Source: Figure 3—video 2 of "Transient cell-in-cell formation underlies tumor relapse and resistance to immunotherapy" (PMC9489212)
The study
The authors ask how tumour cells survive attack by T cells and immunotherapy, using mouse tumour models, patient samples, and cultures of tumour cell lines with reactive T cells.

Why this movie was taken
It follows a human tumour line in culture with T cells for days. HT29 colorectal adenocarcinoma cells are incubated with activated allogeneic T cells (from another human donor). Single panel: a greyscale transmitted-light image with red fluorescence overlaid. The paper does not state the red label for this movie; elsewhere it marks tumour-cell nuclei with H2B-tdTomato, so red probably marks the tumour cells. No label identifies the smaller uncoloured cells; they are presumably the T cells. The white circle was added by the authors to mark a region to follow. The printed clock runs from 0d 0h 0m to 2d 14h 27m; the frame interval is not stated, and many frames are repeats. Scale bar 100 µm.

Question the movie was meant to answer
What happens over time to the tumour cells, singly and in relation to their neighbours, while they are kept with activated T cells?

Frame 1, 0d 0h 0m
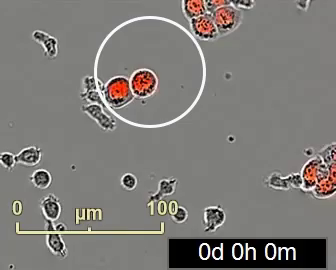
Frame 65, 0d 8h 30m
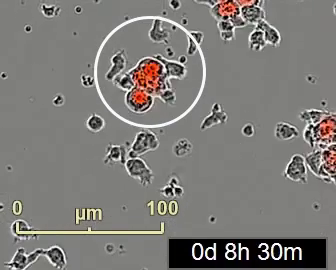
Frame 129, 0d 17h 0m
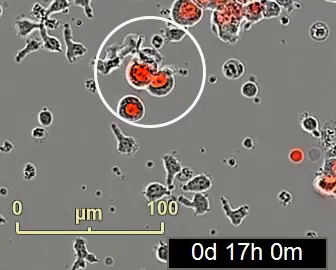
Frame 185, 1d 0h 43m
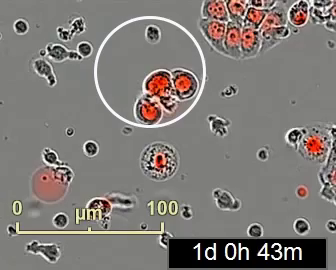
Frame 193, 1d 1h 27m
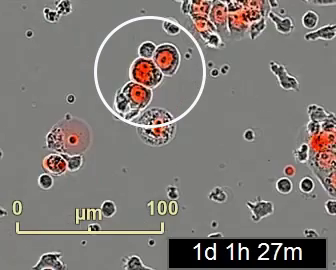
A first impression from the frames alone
Freshly divided tumour cells form a nested-looking body among T cells, then open alive. Seen: two rounded cells give four labelled bodies by about 1h, which pass under one rim. From about 3h to 6h a round labelled body is capped by a curved one, with more label below. By 9h30m three smooth, labelled bodies separate. Known: a crescent-shaped outer nucleus around a round inner cell is typical of cell-in-cell structures, and mitotic rounding can favour entry into a neighbour. Inference: this may be a transient, reversible enclosure that starts at division and hides inner membrane from T cells. Unlike classical entosis, it would release live cells. Stacking in depth could look similar.

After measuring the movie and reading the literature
Dividing tumour cells clump, nest, then separate incompletely
In one followed cluster, four newly divided colon-cancer cells pack under one outline among T cells for about six hours and look partly nested, then come apart as three bodies rather than four, a fleeting cell-in-cell behaviour that the paper already describes for this movie.

This movie cannot show whether one cell is truly inside another. It has one colour, one plane and no membrane label, and there is no HT29 movie without T cells. The pixel test I could run for enclosure was not specific. What follows concerns one cluster.

Two rounded HT29 tumour cells touch at the start. One shows a metaphase-like plate at the second time point, and by about one hour there are four labelled bodies. Within another hour these pack under one outline. From about three to six hours a round body sits under a curved cap, with more label below, while T cells come and go. The packed body flattens, one cell bulges out near eight hours, and separate bodies are clear at nine and a half. The file repeats each image three or four times here, but about fourteen real images, thirty minutes apart, support the sequence. The observation is real.

The opening is not complete. Four bodies go in and three come out. In 30 of 30 later acquisitions the largest label body exceeds its neighbours, with a median of 1.75 times their area, and the summed red does not fall. Either a pair stayed nested, or two daughters fused or failed to finish dividing. The reader's "releases live cells" holds for two bodies, which later divide.

Against nesting, a cap score exceeds 100 degrees in only three of ten nested frames, and later side-by-side clusters reach similar values. A nearby colony also has one smooth rim around many cells. What makes enclosure likelier than not comes from elsewhere in the paper: a two-colour HT29 image with T cells shows a crescent cell around another, and confocal imaging shows enclosure in B16 cells. Shielding from T cells is not visible here; the paper tests it in other experiments.

The core finding is already published for this exact recording: the authors say tumour cells constantly form and leave these structures, and count HT29 with and without T cells in Figure 3E.

What I did not find there is the timing with division. Three of three rounds of joining in this cluster follow a division, two within about an hour, but one showing a smooth shared rim only about six hours later. None of the five B16 movies shows it, and in one the cells compact long after their nuclei double. Mitosis-driven entosis, with multinucleated hosts, is known without T cells, and live escape of inner HT29 cells under NK cells is reported. The division link is a modest, untested lead; the rest is known.

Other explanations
1. Side-by-side or stacked epithelial compaction with no enclosure (about 35%). For: flat fringe, colony rim, cap score of later touching clusters. Against: the crescent is stable for hours and resembles the paper's two-colour image.
2. Why four become three: cytokinesis regression or cell fusion giving a polyploid or binucleate cell (about 55% of this sub-question), one inner cell still enclosed (about 35%), a lost or dead fourth cell (about 10%). For a retained double: larger in 30 of 30 acquisitions, often one smooth large nucleus (frames 115, 123), two-lobed later (frames 244-325). Against fusion: the paper found no cytosol mixing in B16; not tested for this cluster. Against loss: summed red does not fall.
3. T-cell effect versus division effect. T cells touch the clump throughout, but both mother cells were already rounded at the start; division alone can drive entosis. Not separable here.
4. Artefact of repeats, drift or display: rejected; about 14 independent images show one continuous sequence.

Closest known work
PMC9489212 (source, opened): same movie and phenomenon, transient T-cell-associated cell-in-cell with live release. Nearest paper.
PMC5505699 (Durgan 2017, opened): mitosis-driven entosis; one or both daughters enter, or one daughter invades the other and both enter a neighbour; occurs at baseline in HCT116 colorectal cells; hosts more often multinucleated (quantified in MCF7). Same: division just before nesting, possible double-nucleus outcome. Differs: no T cells, and inner death is the main fate.
PMC11984389 (2025, opened): HT29 homotypic cell-in-cell under NK cells at 30 min intervals; inner cells persist, escape, die or proliferate. Differs: NK cells, stem-like outer cells, two colours.
PMC8885815 (opened): reversible ROCK-dependent entrapment resolving within hours, MDA-MB-231 and RPE1.
Left as new: only the timing with division, and the larger body left behind, in one HT29 cluster among T cells.

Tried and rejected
Cap score as proof of enclosure: rejected, only 3 of 10 nested frames exceed 100 degrees while touching clusters reach 100-125. Whole-body outline area: unusable, T cells merge into the mask. Repeated-frame artefact: rejected. Release into single cells only: not supported, the middle body stays larger in 30 of 30 acquisitions. Compaction directly after division as a general rule: not seen in B16 fig3-video1, where label bodies double by frames 175-233 and compaction comes at 465-523. Not run: counting divisions in the other colonies of the main movie, which leave the frame. Searches for a paper joining T cells, division and cell-in-cell found none beyond those listed.

